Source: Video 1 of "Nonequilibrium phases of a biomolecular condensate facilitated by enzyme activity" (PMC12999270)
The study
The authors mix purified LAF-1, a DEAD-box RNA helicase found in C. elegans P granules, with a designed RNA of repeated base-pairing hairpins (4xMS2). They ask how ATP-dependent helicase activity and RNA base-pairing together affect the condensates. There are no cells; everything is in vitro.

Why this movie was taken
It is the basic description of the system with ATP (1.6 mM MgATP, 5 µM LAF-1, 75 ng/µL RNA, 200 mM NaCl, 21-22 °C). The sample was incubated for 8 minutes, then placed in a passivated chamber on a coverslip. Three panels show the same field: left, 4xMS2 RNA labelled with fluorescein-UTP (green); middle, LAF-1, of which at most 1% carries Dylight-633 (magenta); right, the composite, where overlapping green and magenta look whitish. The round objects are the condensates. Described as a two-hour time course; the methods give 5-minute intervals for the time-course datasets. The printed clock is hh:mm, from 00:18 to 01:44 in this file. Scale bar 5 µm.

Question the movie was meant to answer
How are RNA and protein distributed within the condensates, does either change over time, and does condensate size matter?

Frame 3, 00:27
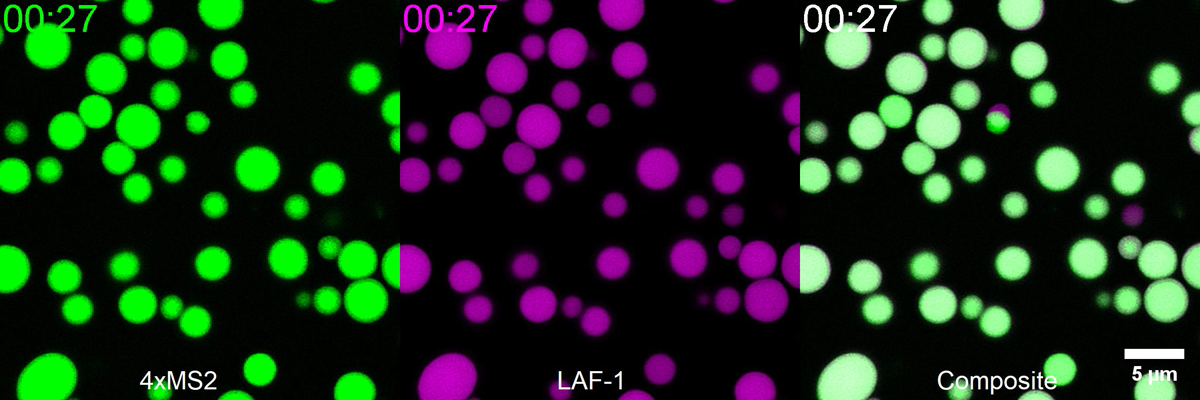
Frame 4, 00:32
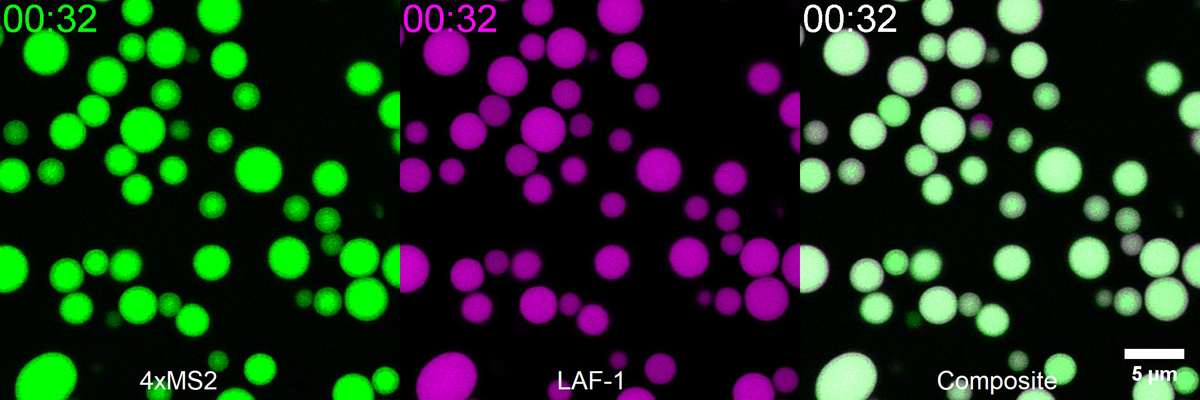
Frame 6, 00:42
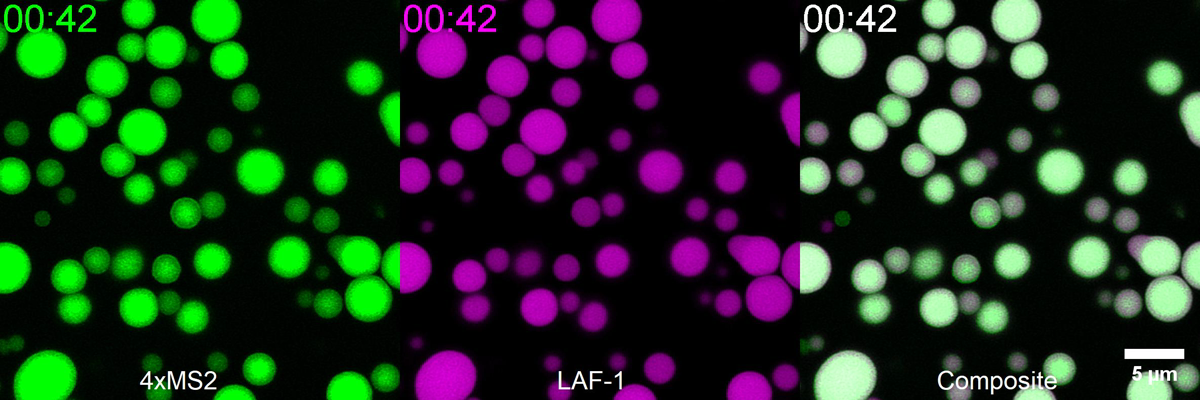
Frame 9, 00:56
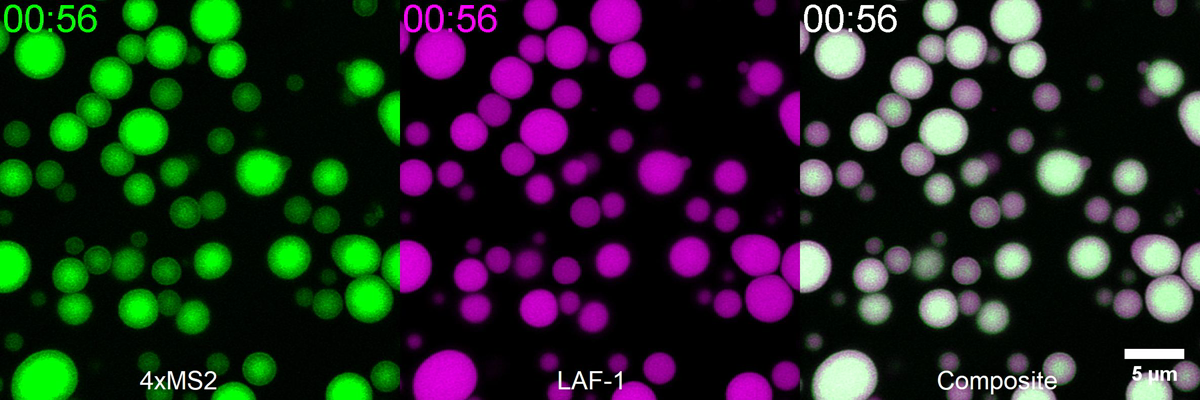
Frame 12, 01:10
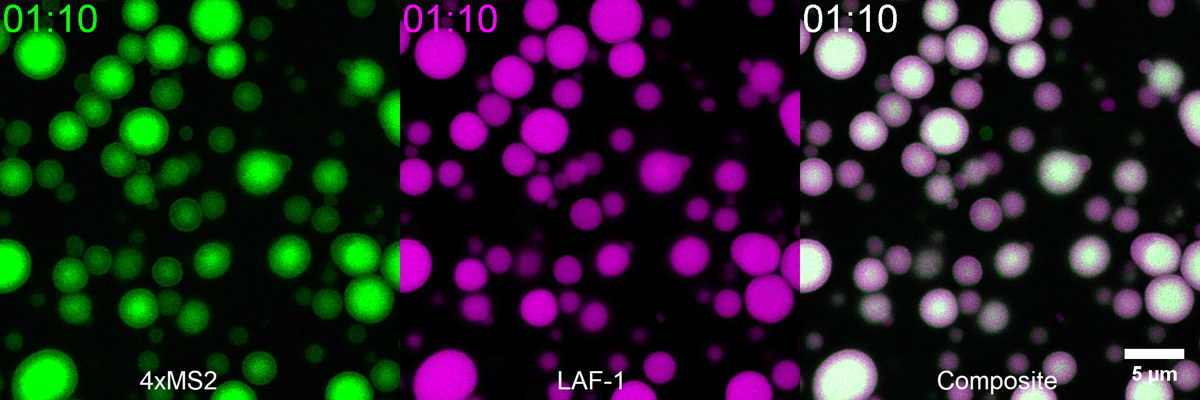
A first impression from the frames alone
Condensates lose RNA from the outside in and in order of size, while the LAF-1 phase persists without dissolving. Seen: small condensates dim throughout by about frame 4, medium ones keep only a weak central maximum by frame 9, and the largest keep shrinking bright centres to frames 18-19. LAF-1 stays even to the edge and diameters hold. Inference: RNA escapes slowly through the surface, and the dense phase does not need its starting RNA load to survive. The RNA profile is a smooth dome with no sharp front. That fits slow transport or slow release from pairing better than a core that separates as its own phase, although a paired network could later harden in the centre. Helicase-driven opening, RNA cleavage and partial bleaching all remain possible. Early saturation prevents rate comparison.

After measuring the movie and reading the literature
Small droplets lose their RNA first
Droplets of a helicase protein and its RNA lose their RNA signal from the edge inward, small droplets first, while the protein remains and the droplets slowly grow; the paper itself reports the RNA loss and its size order.

A helicase protein and a hairpin RNA form mixed droplets. In this movie the RNA signal fades from the edge inward, small droplets first, while the protein stays. I followed 28 round droplets in one field. RNA dimmed in 28 of 28; a central maximum was present in 27 of 28 at the end; and 334 of 378 droplet pairs were in size order by RNA-to-protein ratio.

Some of the first account is wrong. Diameters do not hold: 27 of 28 droplets grew, by about half in volume, so part of the fading is dilution. Protein is not strictly even to the edge: its rim/centre ratio falls from 0.80 to 0.70. The green channel is clipped in 78% of droplet pixels at the start, which hides early loss in large droplets. Signal times volume still falls to about half, and clipping makes that an upper bound on what is left.

Bleaching is an unlikely main cause, because overall loss follows size and starts at the edge. But I cannot exclude a substantial share. In the last four intervals, loss after protein normalisation is 14% in small and 18% in large droplets, without a significant size trend. My earlier raw bound was too strong. No light-dose test, gel or dilute-phase measurement was available, so exit of intact RNA is inferred.

Raw brightness suggested loss time rising as radius squared. Normalised curves collapse best at exponent 1.25 (1.0-1.5), close to the paper's scaling with radius. Domes imply that internal transport also matters, so control is probably mixed (inference).

All of this is the paper's opening result: text, Fig. 1b-e and Fig. S1 show the gradients, surface loss, size order and persistent protein. Its ATPγS and ADP experiments show that less helicase activity means faster loss (Fig. 1f,g, S3), so the helicase retains RNA. The authors infer that folded hairpins are expelled (Fig. S7). That is untested here, and split RNA lacking the stable hairpin also leaves with ADP (Fig. S13). The late centre is not simply smooth: at two hours the paper reports a coarse RNA network and a shell (Fig. 3, S8, S9).

One loose end: a diffusion-only fit gives a loss diffusivity below a rough estimate from the paper's early FRAP. The fit's own size dependence and full early FRAP recovery (S5) speak against a simple reading, so I give it 12%. The observation is real, mostly explained, and already published.

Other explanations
1. Photobleaching. As the main cause 7%; as a contributor about 45%. Against: overall loss is size-ordered and edge-first, and varies with nucleotide. But the late test is not clean. Over frames 15-19 raw centre RNA keeps 0.95 in small (R<1.21 µm) and 0.80 in large (>1.55 µm) droplets; after LAF-1 normalisation this is 0.86 and 0.82, with no significant size trend (rho -0.37, p=0.066, n=25). Frames 14-19 do show one (0.83 vs 0.77, rho -0.70, n=22). Frames 9-14 show none, but large droplets are excluded by clipping. About 14% in four intervals, if all were bleaching at a constant rate, would compound to roughly half over the movie (inference). Late-arriving droplets are about as RNA-poor as residents, but may have been lit out of focus. No bleaching correction found in the paper.

2. Dilution by LAF-1 growth alone, 8%. Volume x1.5 would leave about 0.67; observed 0.33, and 27 of 28 fall below their own dilution value. Dilution and bleaching together were not excluded as explaining much of the mean loss; they do not readily give edge-first size order.

3. Optical size effect, 3% as main cause. It did bias raw-threshold scaling (R^1.7-2.3).

4. Purely diffusion-limited exit, 10%: exponent below 2 and fitted D rises as R^0.63. Purely surface-limited exit with fast mixing is also disfavoured by the domes.

5. RNA cleavage, 10% as an important contributor: untested.

6. Separate RNA core: reported at 2 h (Fig. 3, S8, S9, Video 2). Not resolved here, not excluded late.

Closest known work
PMC12999270 (opened, the source): same finding, with size collapse and nucleotide controls. Left as new here: only the corrections (growth and dilution, late bleaching limit) and the diffusivity question.

PMC11276000 (passages opened): nearest independent paper. Aging RNA clusters give an RNA-rich core and RNA-depleted shell in RGG-d(T)40 condensates. Passages read describe demixing inside, not size-ordered loss.

PMC9156751 (passages opened): Dhh1 droplets; structured RNA arrests them, ATPase activity slows aging. No size-ordered RNA loss in passages read.

PMC11424094 (passages opened): exchange theory, R^2 for internal mixing, R for interface resistance; LAF-1 protein exchange is interface-limited. Protein, not RNA.

Other search hits were seen as listings only.

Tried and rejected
- Raw green thresholds gave exponent near 2; dropped, as LAF-1 normalisation gives about 1.
- Raw late-loss bound on bleaching (0-8% in small droplets) withdrawn: LAF-1-normalised loss is about 14% and lacks a clear size trend.
- RNA shell from the ratio rise near the edge: rejected, since it is present at frame 4 in all sizes; edge blur or channel offset could cause it.
- Outliers: R 1.14 µm droplet shrinks (x0.84 volume), lacks a dome; R 2.06 µm droplet swells x2.92, probably fusion or a touching neighbour.
- Drift: too small to matter.

